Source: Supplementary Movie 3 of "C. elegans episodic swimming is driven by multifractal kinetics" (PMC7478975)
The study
The authors film individual adult worms in liquid for about six days, in small chambers of a microfluidic device (2 mm wide, 0.3 mm high), and analyse the timing of movement and rest from the pixels that change between frames.

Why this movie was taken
It is a comparison for the microfluidic recordings. Wild-type worms are kept without an energy source in wells of a 96-well plate, about twice the diameter and 23 times the volume of a chamber. Greyscale image, no fluorescent marker; worms appear as dark objects. Six wells are seen whole, in two rows of three, with parts of neighbouring wells at the edges; the letters and numbers between wells are moulded plate labels. The number of worms per well is not stated. Played at 10,000× speed; the printed counter and clock run from day 01 +H00M00 to day 06 +H10M24, about 8 min per count. Many file frames are repeats. No scale bar.

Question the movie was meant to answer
How does the worms' swimming activity behave over several days without an energy source when they have more space than in the microfluidic chambers?

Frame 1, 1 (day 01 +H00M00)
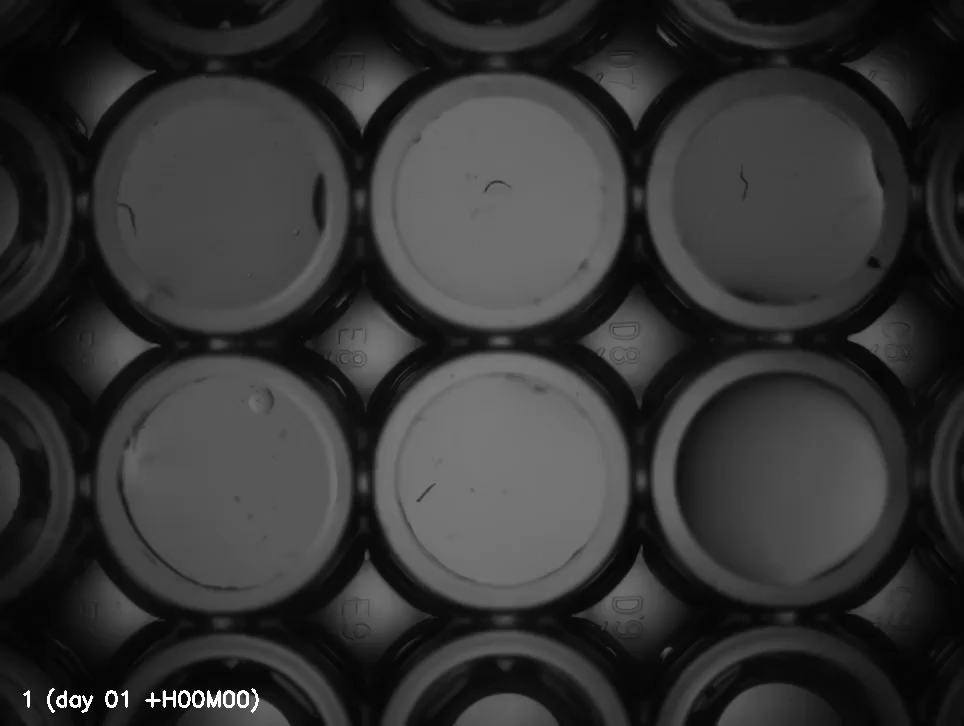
Each animal here is an adult C. elegans in liquid without an energy source, free to swim in far more volume than a microfluidic chamber offers. In swimming, excitatory motor neurons contract body-wall muscle on one side while inhibitory GABA neurons relax the other, so the body bends into alternating C-shapes, roughly one to two cycles per second in other work. That effort draws on glycogen and on fat held in the gut and skin, which cannot be replenished here. Worms kept swimming are known to alternate activity with quiescent bouts, and starvation signalling can also promote rest. The experiment asks how activity and rest are arranged over days, and whether confinement shapes that pattern.

At the start, one worm is clear in each of four wells: a smooth arc and a shallow S in open liquid, a hooked body by one wall, and a nearly straight body in the lower middle well. The arc fits a swimming bend and the straight body could be resting, but either could be a moment within a stroke, so activity cannot be judged yet. No worm is identifiable in the other two wells, where edge shadows could hide one. Counts about 8 min apart will show changes of posture and place, not individual strokes.

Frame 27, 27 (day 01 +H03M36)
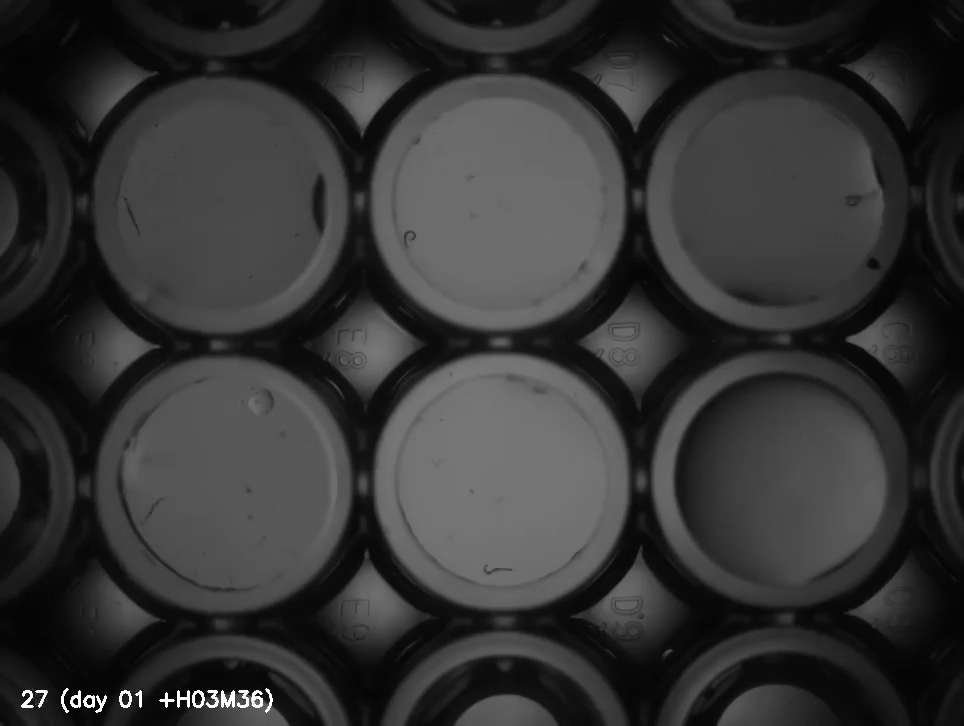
The worms are still active after 3.6 hours without an energy source: stored fuel is evidently still powering their body-wall muscle. Between samples, the upper middle worm crosses from mid-well to one wall and then to the opposite side, passing through arc, straight, S and hooked postures. The upper right and lower middle worms also range widely. Drift in the liquid could carry a worm, but not rebend its body, so the motor circuit must be working. The upper left worm stays nearer its wall yet changes posture and place, so it isn't simply stuck.

An adult now clear in the lower left well, seen at several sites, corrects the earlier count to five visible worms; the last well still shows none. The lower middle worm had left its starting place by 33 min, so its straight pose marked no long rest.

The tight hooks now in two wells are probably deep bends or turns. Rests of a few minutes could fall between samples, but no worm shows sustained immobility.

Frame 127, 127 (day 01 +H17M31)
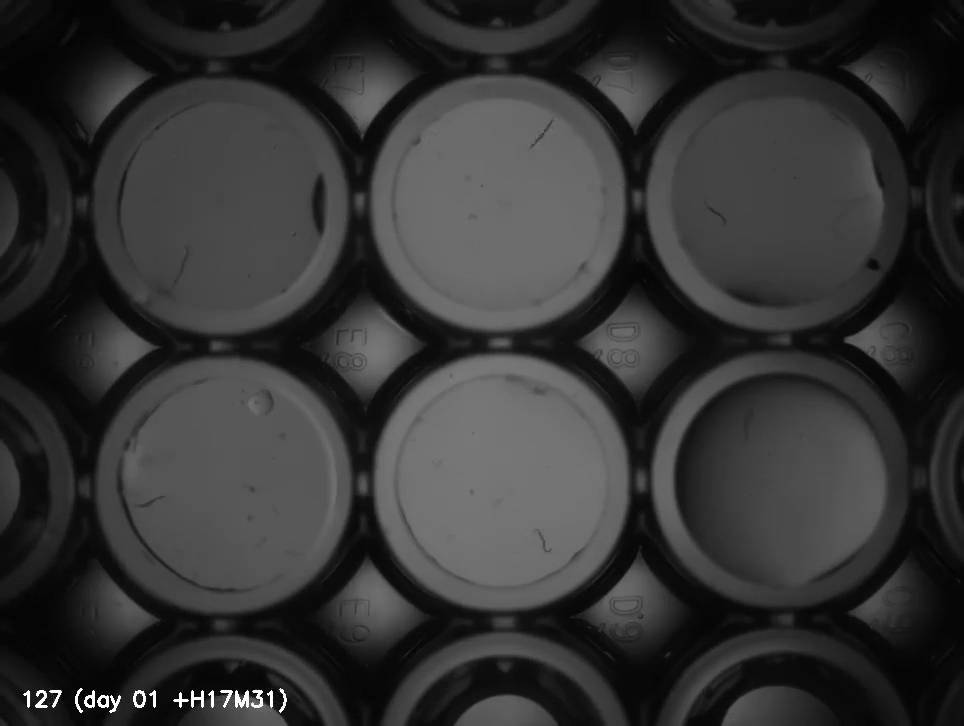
After 17.5 hours without an energy source, the worms still swim, so their motor circuits and body-wall muscle remain working: in the wells where the animal can be followed, outlines about 17 minutes apart seldom overlap. The upper left worm keeps to one side, rebending, until nearly 7 hours, then ranges over its whole well in straight, arced and S shapes. The lower left worm is again near its earlier site, but only after visiting the far side and the upper part of its well, so this isn't one long rest.

The last well also holds a worm: a body first shows at its lower wall at about 8.3 hours, then at several sites, so the earlier count of five becomes six. From about 15 to 16 hours this worm keeps one place while its bend deepens only gradually, then coils and leaves. That could be a quiescent spell or weak local movement, and it is reversible.

Muscle is probably running on glycogen and increasingly on gut and skin fat, which starvation signals such as AMPK activation and reduced insulin signalling help mobilise in other work. Stroke rate and rests of only a few minutes cannot be judged from these samples.

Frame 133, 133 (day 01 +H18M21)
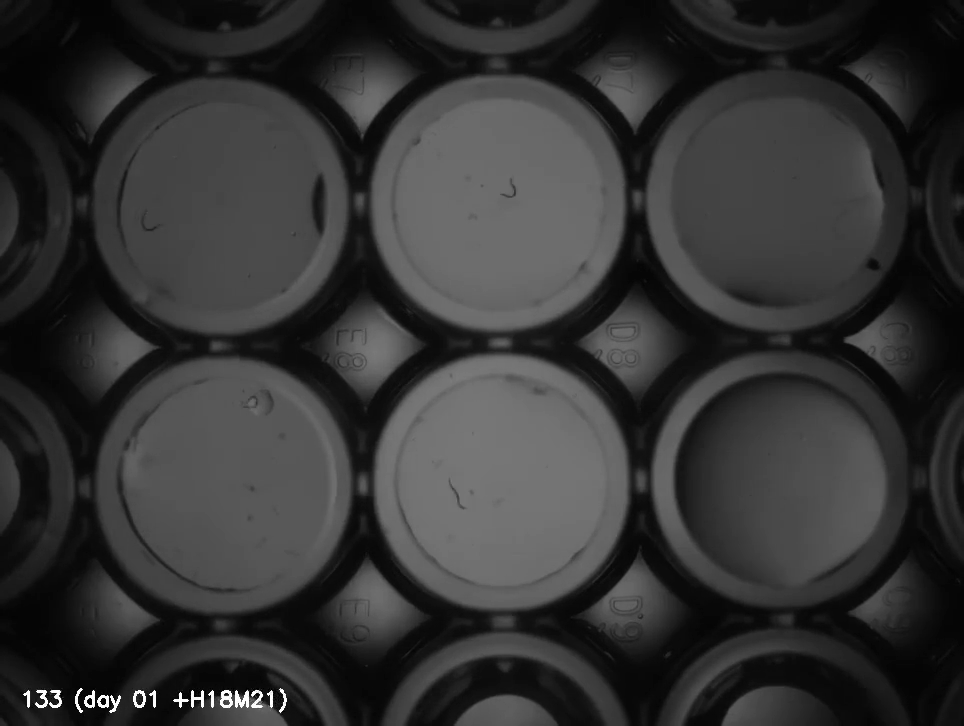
After 18 hours without an energy source, the worms still swim, but closer sampling now hints that not all are equally active at once. The lower middle worm ranges furthest, going from an S near one wall to a tight hook by the opposite wall, then straight, then back to mid-well as an S. In contrast, the upper middle and lower left worms shift only slightly over the first 16 minutes, the former staying nearly straight. Both then move: one crosses to mid-well in a hook, and the other travels across its well and curls up.

This near-stillness could be a quiescent bout, in which sleep-promoting neurons such as RIS suppress locomotion in other work, or simply slow or local swimming caught at similar moments. Recovery within the hour argues against paralysis or depleted fuel. The upper left worm rebends repeatedly near one wall. The two worms on the right relocate, then become undetectable, probably hidden at dark well edges, so their activity cannot be scored.

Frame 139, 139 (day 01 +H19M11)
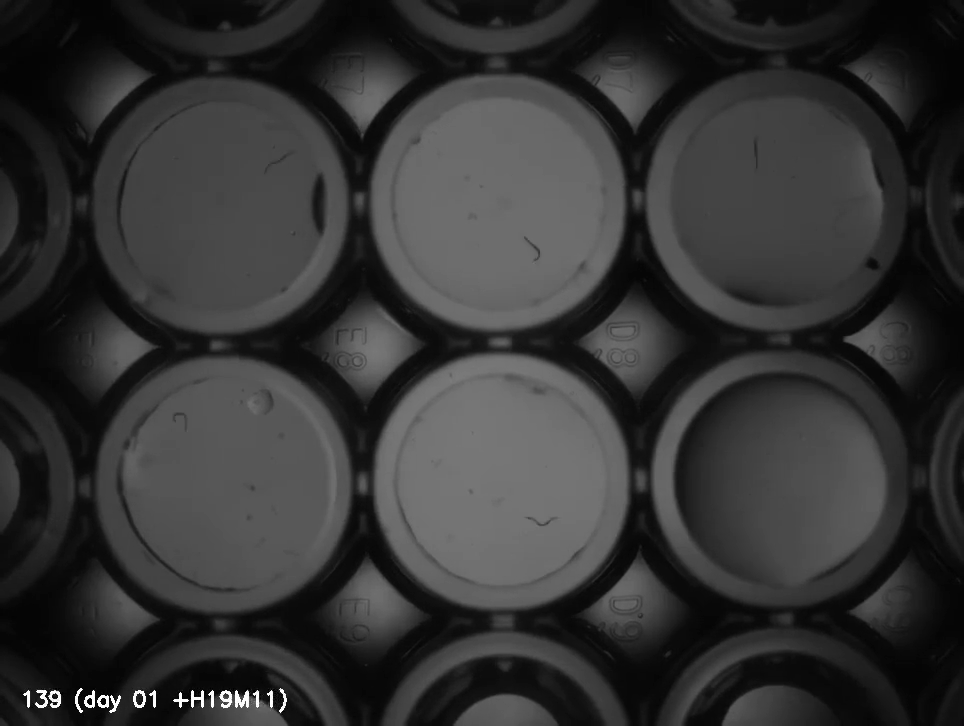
The two worms that barely moved in the last interval are active again, so their near-stillness, whether quiescence or local swimming, was brief and reversible. The upper middle worm goes from mid-well toward the upper side, then to the opposite side by 18.9 hours, nearly straight at both, and ends hooked. The lower left worm uncurls, then bends into sharp angles as it moves toward another wall. The upper right worm reappears and crosses toward mid-well, so its disappearance was poor visibility, not inactivity. The lower right worm still cannot be scored.

Position alone is a poor measure of rest: the lower middle worm stays by one wall for about 17 minutes but changes from nearly straight to strongly curved, so its body-wall muscle is active there. It then leaves with several bends along its body, unlike the single C-bend typical of swimming; this might be a crawling-like posture or a turn. Nineteen hours without an energy source have not abolished locomotion in the five visible worms.

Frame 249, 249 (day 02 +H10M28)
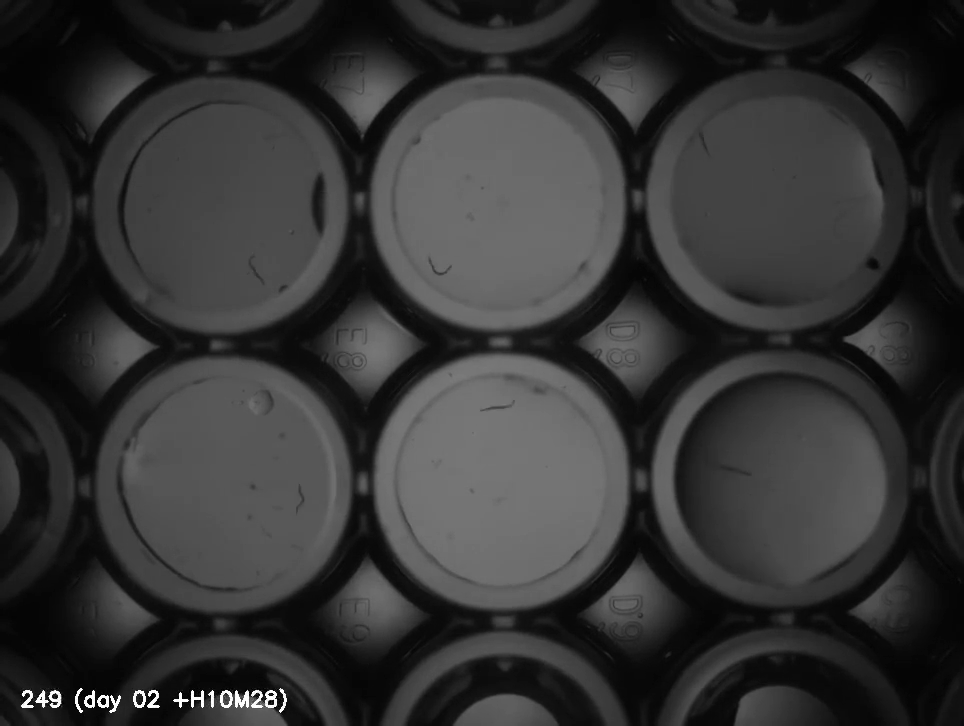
At about 34.5 hours without an energy source, all six visible adults still relocate and rebend, but three have begun to roam less. From about 27 hours the upper right worm is confined to one part of its well beside the wall, hooking and straightening there. The upper middle worm, which earlier crossed its well within 17 minutes, now shifts only about a quarter of its body length between such samples and works slowly around one side. The lower middle worm is mostly in the upper half of its well. All three keep changing curvature, so this is local swimming or movement broken by short pauses, not one unbroken rest.

The upper left worm is mostly in the upper part of its well from about 24 to 32 hours, with excursions to the far wall, before crossing to the opposite side. The lower left worm still roams fully, moving more than a body length between samples. The lower right worm, unscorable in the last notes, reappears at a side wall at about 22 hours, is near the upper wall by 24.5 hours and lies across mid-well now, so its absence was poor visibility.

Starvation signalling, fatigue or a settling of food search could each reduce roaming; stroke rate is not resolved, so slower beating is neither shown nor excluded.

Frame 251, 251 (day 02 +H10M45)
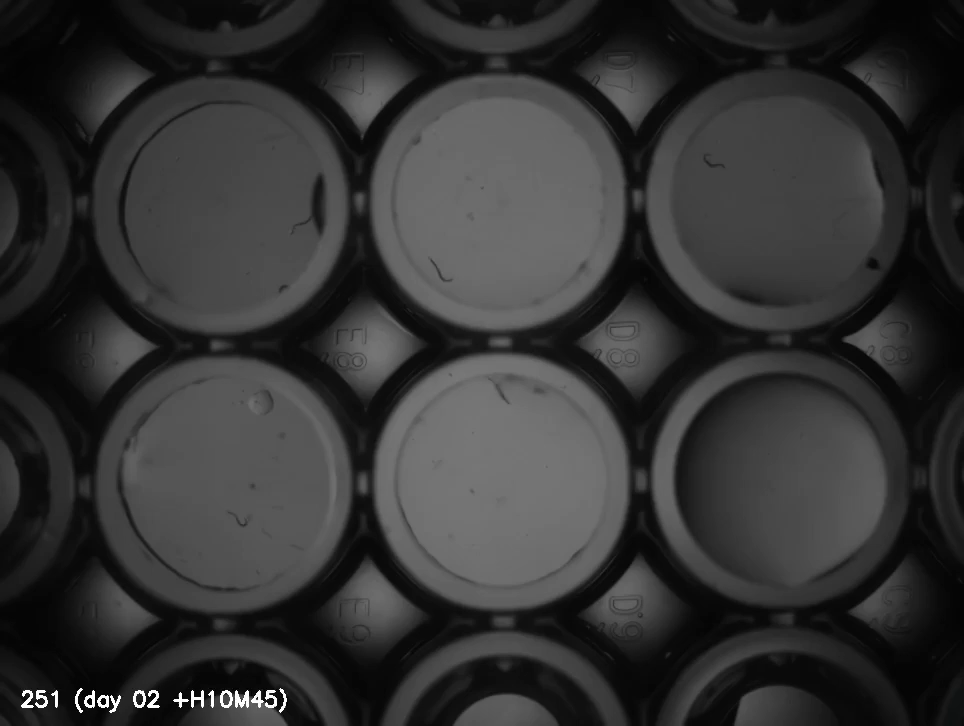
At about 34.8 hours without an energy source, the worms' motor circuits still rebend the body, although several animals gain little ground over these 17 minutes. The upper middle worm stays in almost the same place but opens from a deep U, like a swimming C-bend, into a long J. The upper right worm, nearby, goes from nearly straight to tightly hooked, and the lower middle worm turns and moves closer to its wall. Local swimming or turning could explain this, as could a rest interrupted by movement. Either way, none of the three simply held one posture throughout.

The upper left and lower left worms each travel about two body lengths, one to its wall as a shallow S, the other inward into a hook. The lower right worm has left mid-well and is undetectable, probably at the dark edge. Muscle is therefore still fuelled, but two moments cannot separate continuous swimming from intermittent bouts.

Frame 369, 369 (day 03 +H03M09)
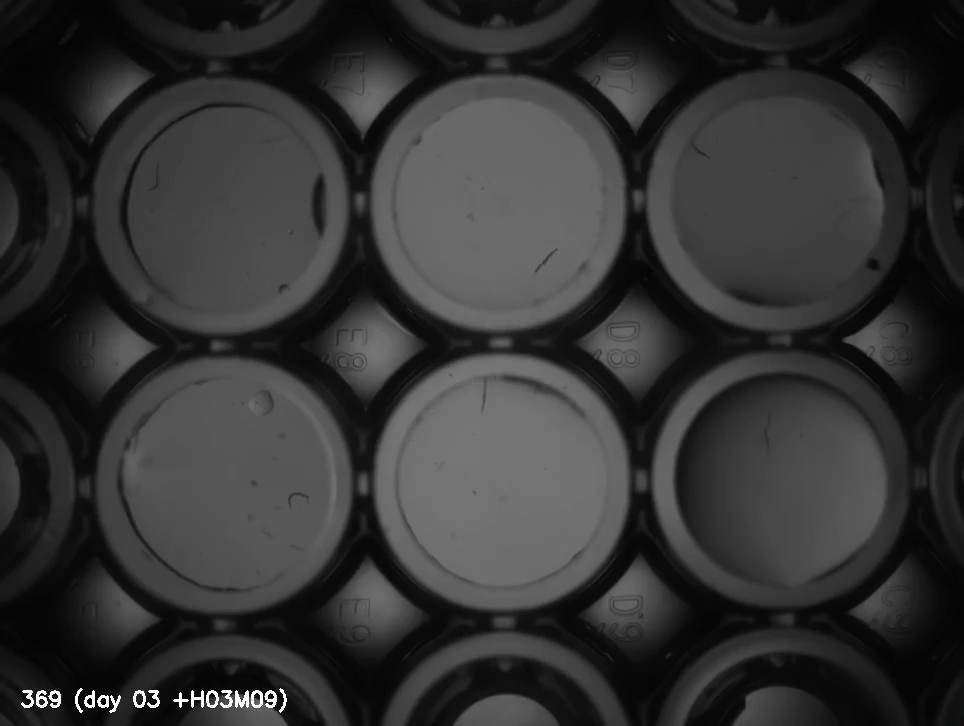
At about 51 hours without an energy source, all six adults can still bend, but rest and roaming now differ between them. The lower right worm gives the clearest long rest so far: from about 43.5 to 48.7 hours it keeps one place and slanted posture with only slight changes, then is curved elsewhere by 49.8 hours and moves again by 51. So more than five hours of near-stillness is reversible here, which fits quiescence, perhaps promoted by starvation signalling, and not loss of muscle power.

The lower middle worm stays by its wall but does not rest throughout: it is hooked, straight, held slanted one way for over an hour, then swung the other way and back within half an hour. At about 50.6 hours a tiny worm-like object, roughly a quarter of an adult's length, appears beside it and is in mid-well 17 minutes later. It is probably a hatched larva. In other work, food loss inhibits egg-laying, and embryos may hatch inside and kill the parent (PMC3229504); whether this one hatched inside or outside cannot be seen.

The upper left and lower left worms cross their wells repeatedly, and the upper middle worm, after hours in one part of its well, reaches the opposite side. The upper right worm remains local for the whole 16 hours, alternating between straight and hooked, so it is active in place.

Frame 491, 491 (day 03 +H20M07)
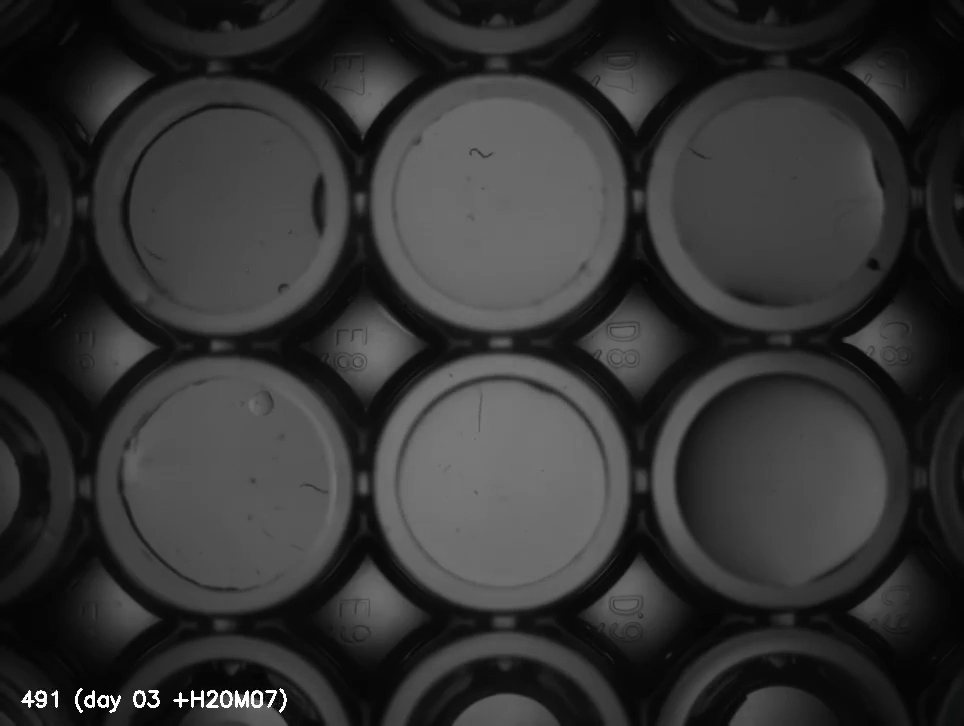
At about 68 hours without an energy source, the lower middle worm has stopped swimming, while small mobile young are now seen in its well. It still bends by its wall until about 54 hours, is nearly hidden at the dark edge around 57 hours, then reappears gently curved. From about 60 hours it holds almost one outline, straightening slowly, and its body looks thinner and paler than before. A worm-like object a quarter of adult length keeps turning up at new sites through the same hours, coiled or bent, so it is probably a swimming larva. Starved hermaphrodites commonly retain embryos that hatch inside and consume them (PMC3229504), which would explain thinning and immobility together; hatching inside the body is not seen, and deep quiescence or death from exhaustion remain possible.

The lower left worm crosses its well until about 57 hours, then stays within about a body length in mid-well for some ten hours. It sometimes keeps nearly one outline for an hour, but coils, straightens and kinks between such spells, then moves to the side wall at about 67.5 hours, so these pauses are reversible. The upper left worm still roams, and the upper middle worm travels around its periphery. The upper right worm remains local, now for about 41 hours, alternating between straight and hooked. The lower right worm changes place until about 55 hours, then cannot be scored.

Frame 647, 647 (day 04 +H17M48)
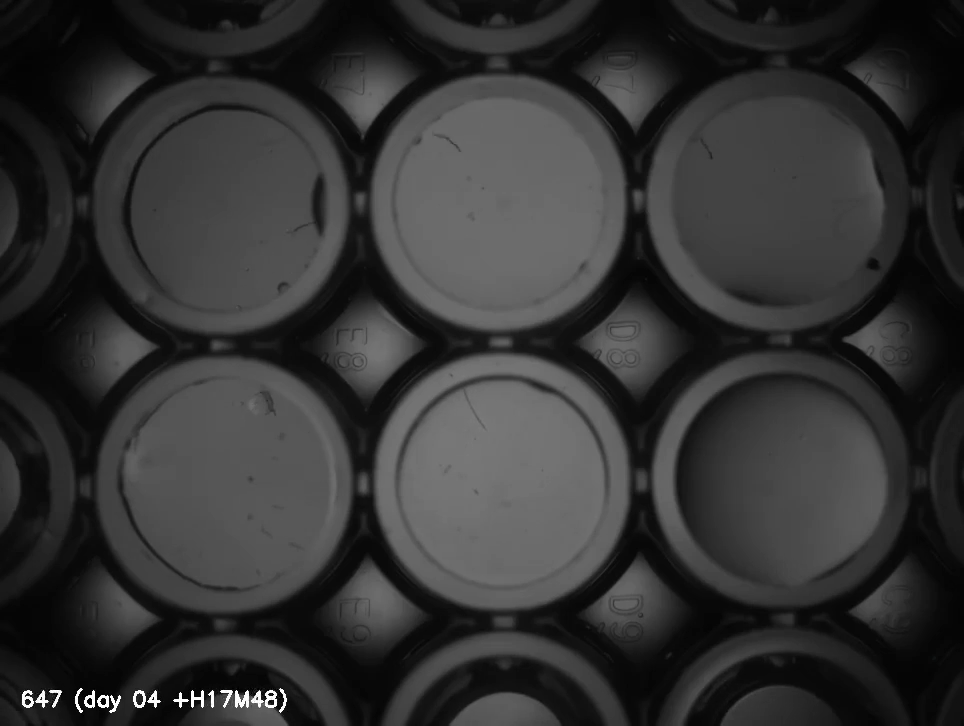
At about 90 hours without an energy source, four worms still bend and relocate, but two of them are narrowing their range, while the lower middle worm is probably exhausted or dead. It stays extended by the same wall throughout. It does not turn for about 14 hours, then tilts by roughly 20 degrees within an hour or two and slowly on to about 30 with almost no bending, as expected if the liquid or a passing larva turned a passive body. Its stillness now spans about 30 hours, so brief quiescent bouts are unlikely; deep quiescence is not excluded.

Starvation alone has not shut down locomotion. The upper middle worm ranges over the upper half of its well in arcs, coils and S-shapes. The upper left worm crosses its well until about 76 hours, then keeps to one side, rebending, and for over an hour near the end barely changes. The lower left worm lies by the side wall for about eight hours, then works along the upper wall, moving little between samples but still rebending. The lower right worm is visible from about 79 to 84 hours at several sites and in several postures, so it too remains active.

The upper right worm remains local and is often short and dark, as if tightly folded or tilted toward the viewing axis, before straightening and changing less.

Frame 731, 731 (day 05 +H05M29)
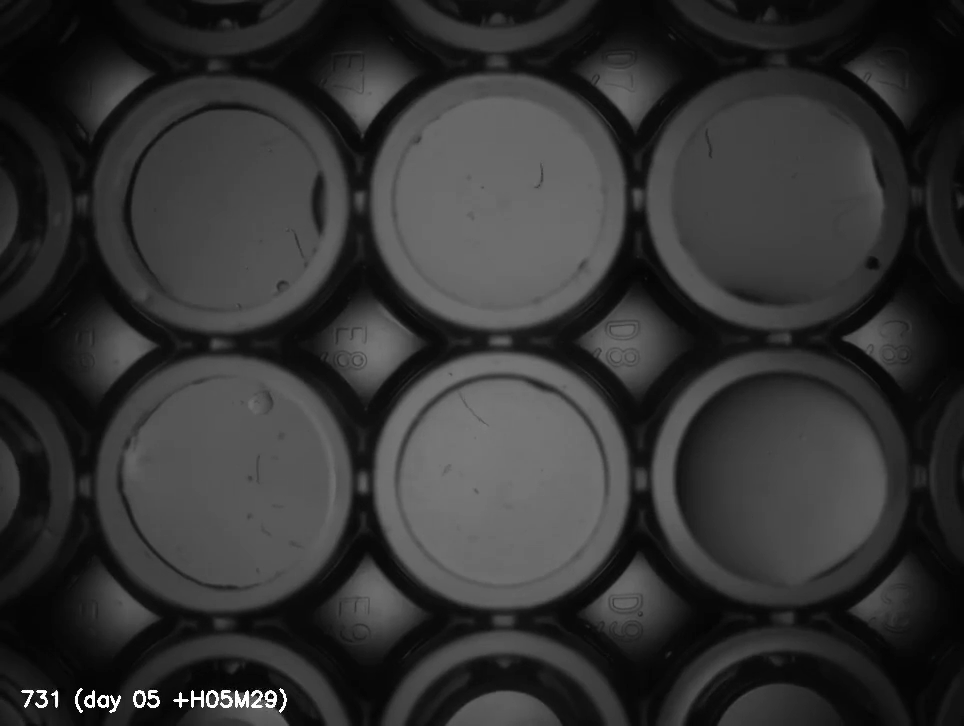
At about 101.5 hours without an energy source, activity is increasingly uneven between animals. The lower right worm, long out of sight, swims clearly at about 93 to 95.5 hours: it passes from one side to the lower wall, mid-well and the upper part within about two hours, sinuous or hooked each time, then is hidden again. The upper middle worm is also mobile, moving from one side of its well to the other through S-shaped, straight and coiled postures. Their motor circuits and muscle evidently still have fuel.

The lower left worm leaves the upper wall at about 95.5 hours, visits the far side within an hour or so, then settles in mid-well, where it keeps rebending. The upper left worm stays beside one wall and now moves in spells: its outline hardly changes for up to nearly three hours, then shifts and rebends, which fits long quiescent bouts or feeble movement. The upper right worm changes from hooks to shallow bends and small reorientations, with outlines overlapping more and more; declining drive or failing muscle is possible.

The lower middle worm remains extended, turning only another 10 degrees or so and curving slightly, now after about 40 hours. Exhaustion or death looks more likely, but deep quiescence isn't excluded.

